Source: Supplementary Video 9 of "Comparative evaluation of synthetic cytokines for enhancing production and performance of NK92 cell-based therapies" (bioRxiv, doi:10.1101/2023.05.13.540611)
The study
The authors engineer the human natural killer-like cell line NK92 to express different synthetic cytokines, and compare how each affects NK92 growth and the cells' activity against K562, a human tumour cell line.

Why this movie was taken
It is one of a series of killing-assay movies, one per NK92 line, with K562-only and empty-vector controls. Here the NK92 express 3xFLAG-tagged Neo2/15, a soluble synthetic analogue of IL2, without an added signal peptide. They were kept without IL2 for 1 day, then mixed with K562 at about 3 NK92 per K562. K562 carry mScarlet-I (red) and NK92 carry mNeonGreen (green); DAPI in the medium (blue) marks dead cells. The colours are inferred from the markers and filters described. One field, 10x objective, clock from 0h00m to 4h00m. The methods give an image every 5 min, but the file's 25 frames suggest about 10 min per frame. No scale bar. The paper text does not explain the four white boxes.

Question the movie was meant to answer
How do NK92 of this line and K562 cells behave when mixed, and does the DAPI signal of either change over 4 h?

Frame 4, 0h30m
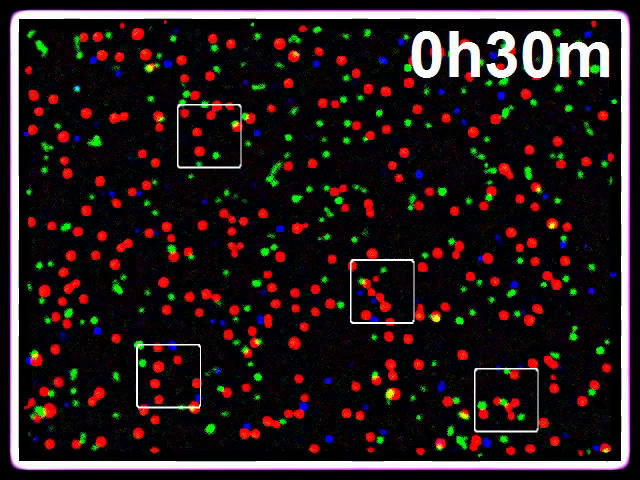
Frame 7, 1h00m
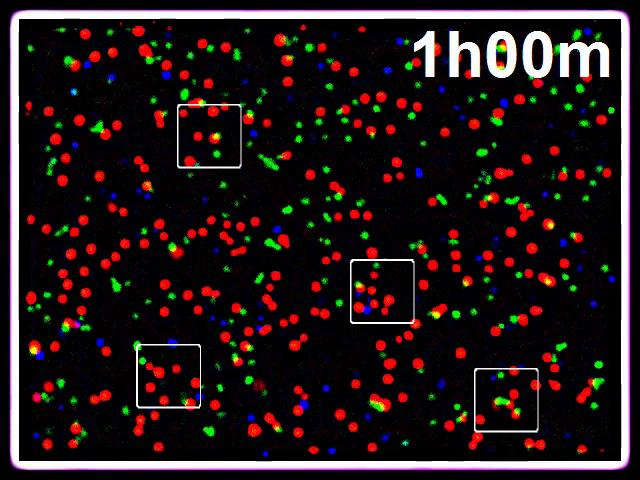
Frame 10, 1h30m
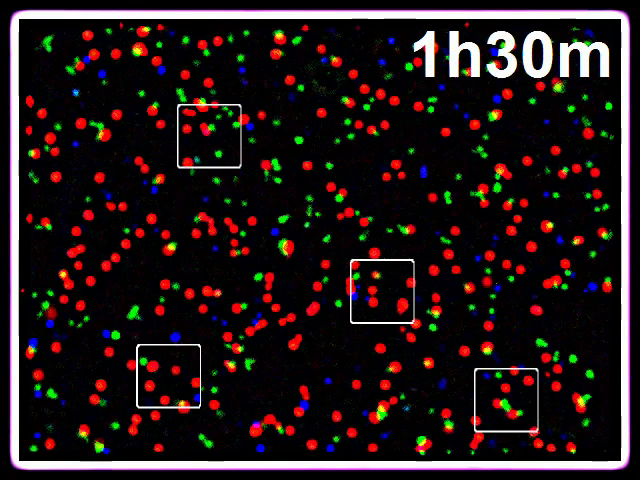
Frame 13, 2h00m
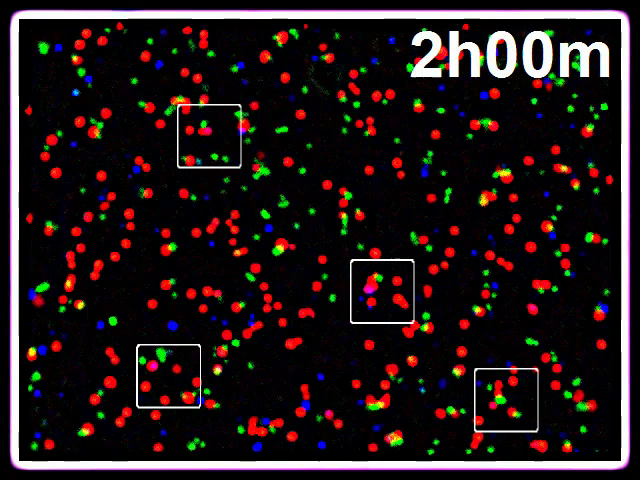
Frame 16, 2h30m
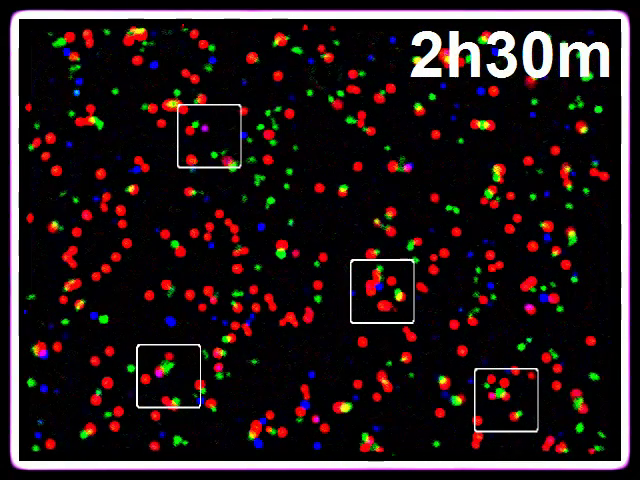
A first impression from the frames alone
One K562 appears to resist NK92 contact for about three and a half hours while more NK92 join it. Seen: a K562 overlapped by mNeonGreen at 0h30m can be followed at almost the same place through 4h00m, with NK92 signal on it in nearly every frame and no clear DAPI. From about 2h40m extra NK92 material joins the pair. Inference: since other targets here take up DAPI after 20–30 min of contact, this target may be resistant, the synapse may be inhibitory or non-lytic, or the effector may be spent and unable to let go. Failed kills are known to prolong NK contact in other systems, and long contact could call in more effectors. This is a cleaner case than the notes' general remark that many contacts do not kill, because one site can be followed for most of the movie.

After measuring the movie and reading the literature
Killer cell clings for hours without visible death
One leukaemia cell is touched by killer cells for about three and a half hours without clearly taking up a death dye, and 15 of the 16 contacts that could be followed for two hours or more in this movie were the same, so it is not shown to be specially resistant.

Limits first. The movie has one focal plane, no reporter of caspase, granzyme or degranulation, and ends at 4 h. Resistance, inhibition and exhaustion are therefore all untested.

What is seen is close to the first reader's account. One large K562 has NK92 green on it in all 22 frames from 0h30 to 4h00, without clear DAPI. A single NK-sized body lies on it, changing side, until about 2h40. Its DAPI is 10-24, then 29 in the last frame, and its red outline is larger in four late frames, so an early step towards death is possible. The two last links of the track are less secure than the rest.

The reason for calling it special is that other targets take up DAPI after 20-30 min. In this movie 9 of 219 tracked contacts gave DAPI, 5 of the 9 within 30 min. Of 16 contacts followed for two hours or more, 15 stayed DAPI-negative; mirrored green gave one such run. Another K562 near the top behaves likewise. So among contacts that can be followed, this one is not exceptional.

Several measurements limit that. Tracks are lost twice as often in contact (22% against 11% per frame), and blue objects increase from 24 to 55, so dead cells may leave the red count. The paper's Fig. 5F shows roughly a third of K562 lost by 4 h for this line, by eye. Nor do the other lines agree on a rate: cumulative DAPI in contact by 2 h is 4% in V7, 31% in V14, 48% in V10 and 64% in V8, the last in a movie where DAPI also rises away from NK92. Long DAPI-negative contacts occur in all four, but the low uptake is shared only with V7.

The extra NK92 come as one cluster, about three cells in area, from the right, with red material attached; small red material lies beside it again from frame 20. The target moves more afterwards (median step 5.0 against 1.1 px). Being tugged is an inference. Recruitment by long contact was not detected: 4/168 against 15/549 in V9, 12/894 against 50/3170 over five movies, with V8 opposite. This is too few to exclude it.

The nearest paper opened reports NK92-MI contacts longer than 1 h; another reports NK cells dragging targets. What is left is a single site with a possible tethered remnant. I rate it an ordinary case whose cause cannot be told from this movie.

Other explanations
Not all exclusive; none can be tested here.
1. Death programme begun but membrane still intact: 15%. For: DAPI 29 and larger red area at the end. Against: red mean stays 205-220.
2. Inhibited or spent effector: 8%. The NK92 body shifts round the target in frames 10-17, so it is not frozen; no granule marker.
3. Intrinsically resistant target: 7%. For: contact with one NK92 then a cluster. Against: 15 of 16 long runs look the same, though these are survivors.
4. Overlap without contact, or identity change: 5%. The green body keeps to the cell for 22 frames; one focal plane only.
Separate claim, long contact calls in more NK92: not detected, weak test. New green on V9 contacts of 6 frames or more 4/168, on newer contacts 15/549, on uncontacted cells 43/2770; all five NK92 movies pooled, 12/894 against 50/3170. In V8 alone it runs the other way (2/46 against 3/393). About 5%.

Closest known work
Nearest: PMC5216932 (opened by passage): NK92-MI often keeps contact with targets for more than 1 h. Same: long contact by an NK92 line. Differs: U-2 OS targets, no individual target followed without death in the passages read.
PMC3945532 (opened by passage): contacts scored for duration and outcome; activated primary NK conjugated 65 min and attached 110 min on average, and sometimes dragged targets (data not shown). Same: long attachment, dragging. Differs: primary NK, 293T.
PMC2980494 (opened by passage): about 40% of NK cells that contact targets are cytotoxic.
PMC4820656 (opened by passage): about 75% of resting NK do not kill K562.
PMC8410835 (opened by passage): several CTL can add sublethal hits on one target; CTL, solid tumour.
PMC4354371 (failed kills prolong the synapse) could not be opened; recalled only.
Left as new: one K562 held in turn by a single NK92 and by a cluster that seems to carry red remnant material; n = 1.

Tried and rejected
First tracker locked on to the frame border. V8 as a clean negative control: 202 of 275 K562 exceed the DAPI cut by 4 h, many far from NK92, median DAPI 19 to 72, so DAPI cannot be compared between files. In V9 the hazard of DAPI per frame was only slightly higher in contact (8/932) than out (18/3389), so even the DAPI events are weakly tied to contact. The 20-30 min rule: the 9 events came at 1, 2, 2, 3, 3, 6, 7, 8 and 9 frames; 5 of 9 within 30 min. My earlier wording that the other movies agree and that Fig. 5F shows rare killing was too wide and is withdrawn. Positive check: the measure finds 16 DAPI-positive K562 at 4h00, and magenta cells are visible.

